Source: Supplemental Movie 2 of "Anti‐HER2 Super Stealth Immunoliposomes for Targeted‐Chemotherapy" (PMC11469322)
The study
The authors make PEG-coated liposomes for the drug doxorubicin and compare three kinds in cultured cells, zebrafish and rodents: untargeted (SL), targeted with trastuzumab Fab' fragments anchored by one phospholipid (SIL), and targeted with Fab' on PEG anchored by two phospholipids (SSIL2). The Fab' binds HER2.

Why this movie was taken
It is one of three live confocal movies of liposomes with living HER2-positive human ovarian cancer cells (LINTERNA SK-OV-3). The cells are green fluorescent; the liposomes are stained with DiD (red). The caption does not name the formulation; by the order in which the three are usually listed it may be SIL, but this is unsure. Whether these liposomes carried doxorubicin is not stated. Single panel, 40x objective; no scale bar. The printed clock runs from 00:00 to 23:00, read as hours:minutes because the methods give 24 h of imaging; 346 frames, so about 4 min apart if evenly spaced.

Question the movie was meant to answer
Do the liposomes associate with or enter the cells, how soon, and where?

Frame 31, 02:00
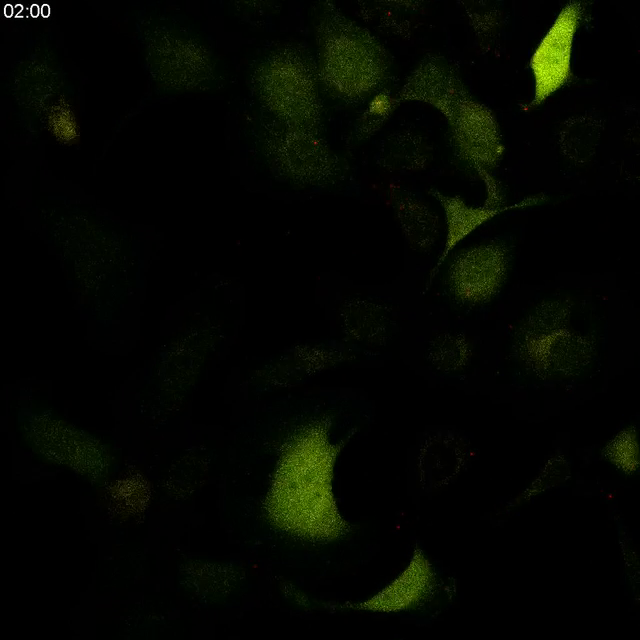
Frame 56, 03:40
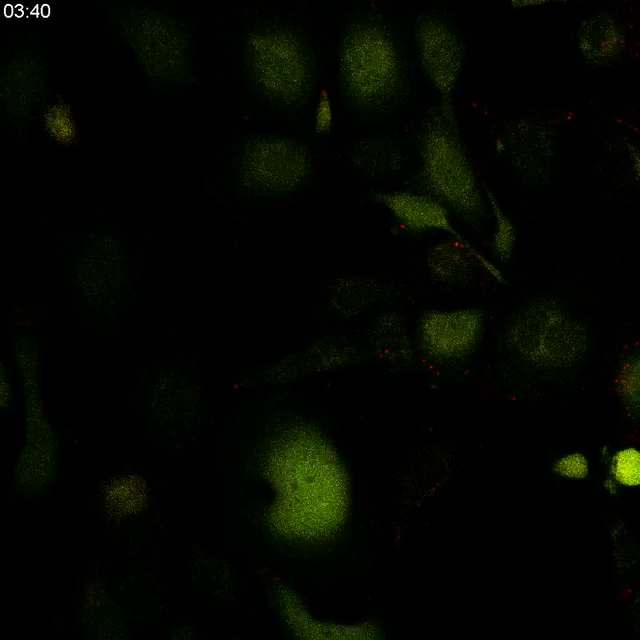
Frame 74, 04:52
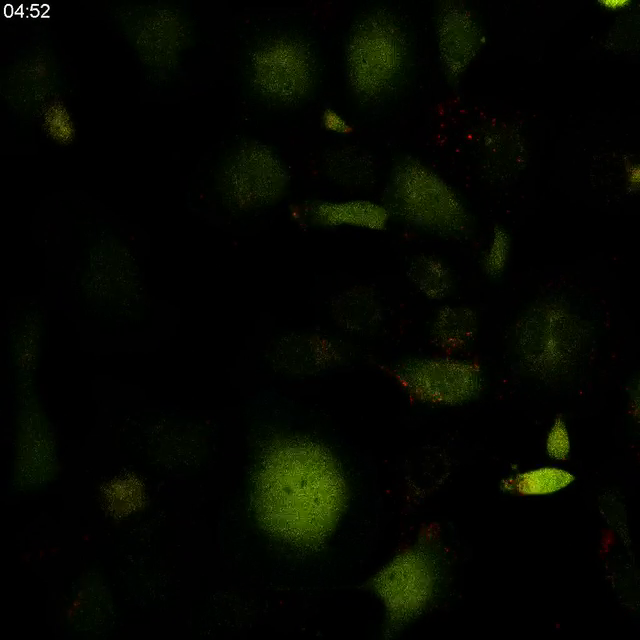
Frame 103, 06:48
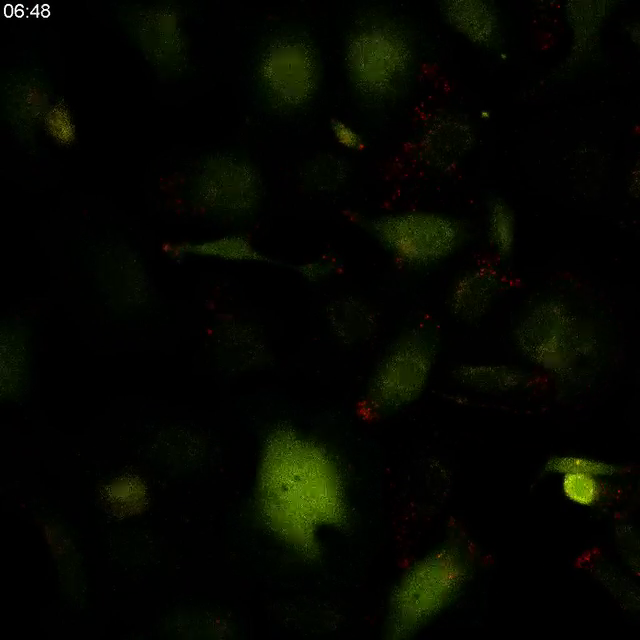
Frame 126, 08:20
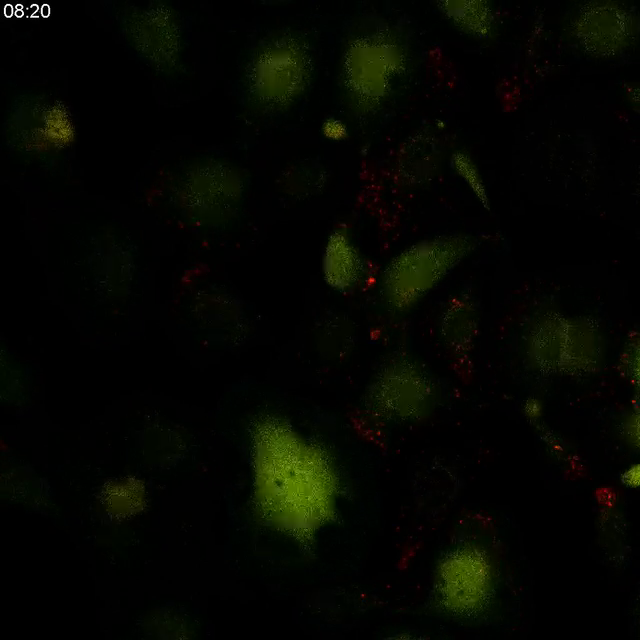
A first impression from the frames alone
A juxtanuclear line or star present before loading later gains a persistent DiD-like spot. Seen: in the earliest sheets this cell already has a small linear or X-shaped central structure brighter than its cytoplasm. From about 17:44 a small spot with DiD-channel signal is repeatedly visible at or near the same central site, and it remains to 23:00 while peripheral puncta rearrange. Established: the Golgi, recycling endosomes and late endosomes cluster near the centrosome. Inference: this may be DiD delivered to a central compartment, the best single candidate in the field for true internalisation. It could also be autofluorescence, a fold or seam between two nuclei, or surface puncta above the cell. The notes do not explain this structure.

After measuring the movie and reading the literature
Late red dye spot beside internuclear line
In one cell, a bright streak that was there before the liposome dye arrived gained no selective dye, while a separate dye spot appeared about 10 pixels away, stayed for about three and a half hours and left before the movie ended; whether the dye was inside the cell is untested.

Entry of the dye into the cell cannot be shown here: there is no z-stack, marker or acid wash. What follows concerns one cell of one followed.

The first reader saw a central line or star before dye had accumulated and a red spot near it late on. Both exist but are separate. With five frames averaged, the star is brighter cytoplasm between two dark ovals, probably nuclei or lobes, followed to about frame 213. It is 1.2-1.3 times redder than GFP cells of equal brightness from the start and remains so at the end (1.34 at frames 1-5, 1.20 at 339-343, 1.32 at 346). By the reader's own test the line did not take up DiD. The sharper line from about frame 257 lies where the seam was, but may be a fold or fibre in a changed focus.

The spot forms from a red haze from about frame 253 and is compact by about 297. Its red/green ratio, about 1.75 against below 0.8 in GFP cells, excludes bleed-through. It lies about 10 px from the line and moves with it at frames 259-290, though co-motion is weak later when both hardly move. For 208 minutes its steps are at most 3.2 px; at frames 344-346 a similar body appears 8, 13 and 26 px further on, ending near the cell edge, with the image itself still.

Two checks went against a loading story. The spot brightened 2.43-fold from frame 291 to 342, but five other red bodies changed 0.99- to 3.38-fold, so the rise may be focus or display. And red patches inside cell outlines are only about twice as common late as in shifted images: 17 of 35 cells against 10.0 in Movie 2, and 20 of 24 against 11.25 in Movie 3. The excess in Movie 3 is there by frame 61 (7 of 16 against 2.25), while Movie 1 shows no clear excess (2 of 31 against 1.5). The compact juxtanuclear patches of Movie 3 were seen by eye and not counted.

A clustered endosome or lysosome (about 45%) and a clump on the surface (about 40%) are nearly level. Passing bodies are unlikely to explain the hops. Trastuzumab reaching lysosomes by 8 h is known, so nothing new in mechanism is claimed. The paper describes these movies only as interaction, Figure 3 shows doxorubicin in other cells, and the supplement text has no live imaging. The useful result is the correction: line and spot are not one compartment, and the spot does not last to the end.

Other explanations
1. Liposome clump on or under the cell (about 40%). For: round, 7 px, like some drifting bodies; abrupt hops to the edge; brightening shared with other bodies. Against: 208 min of near-fixed position, which a bound clump could also show.
2. Passers-by at 344-346 after the spot vanished (below 5%, hops only). 22 other one-frame bodies in 344 frames give about 0.0004 per frame within 30 px; this assumes even spread, and needs the spot to vanish at the same time.
3. Bleed-through or autofluorescence: rejected for the spot; fits the line.
4. Focus or display change: cannot be excluded as the cause of the spot's rise in brightness; it cannot by itself give the spot's R/G of 1.75.

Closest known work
Nearest, opened: PMC7551206, trastuzumab internalises slowly and by 8 h colocalises with LAMP1. Same: HER2 antibody, late delivery over hours. Differs: free antibody with marker, no liposomes. What is left as new: only one unmarked DiD spot with timed residence and leaving, in one cell.
PMC7551051 (opened): review; a trastuzumab-drug conjugate fills lysosomes of SKOV3 cells by 24 h, with reports also of poor HER2 internalisation. Same cells and time scale; no liposomes.
PMC11077693 (opened): trastuzumab immunoliposomes enter KPL-4 and SKBR3 within 2 h; other dye, no position over time in the passages read.
PMC6538630 (opened): HER2 recycling; perinuclear lysosome clustering after SORLA loss. Related compartment only.
PMC4891137 (opened): the passage returned did not bear on position.
PMC5127043 (not opened, search abstract only): nanoparticles and binucleate macrophages; here the cell already looked two-nucleated at frame 1.

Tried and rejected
Line gains DiD: rejected by matched R/G; an earlier unmatched comparison misled because R/G rises with brightness. Spot on the line: rejected until frame 343. Spot lasts to 23:00: rejected. Hop as stage shift or repeated frames: rejected. Brightening as proof of loading: dropped, since other bodies brighten 0.99-3.38-fold. Movie 3 and Movie 2 patch counts as proof of entry: dropped, since shifted images give about half as many late.

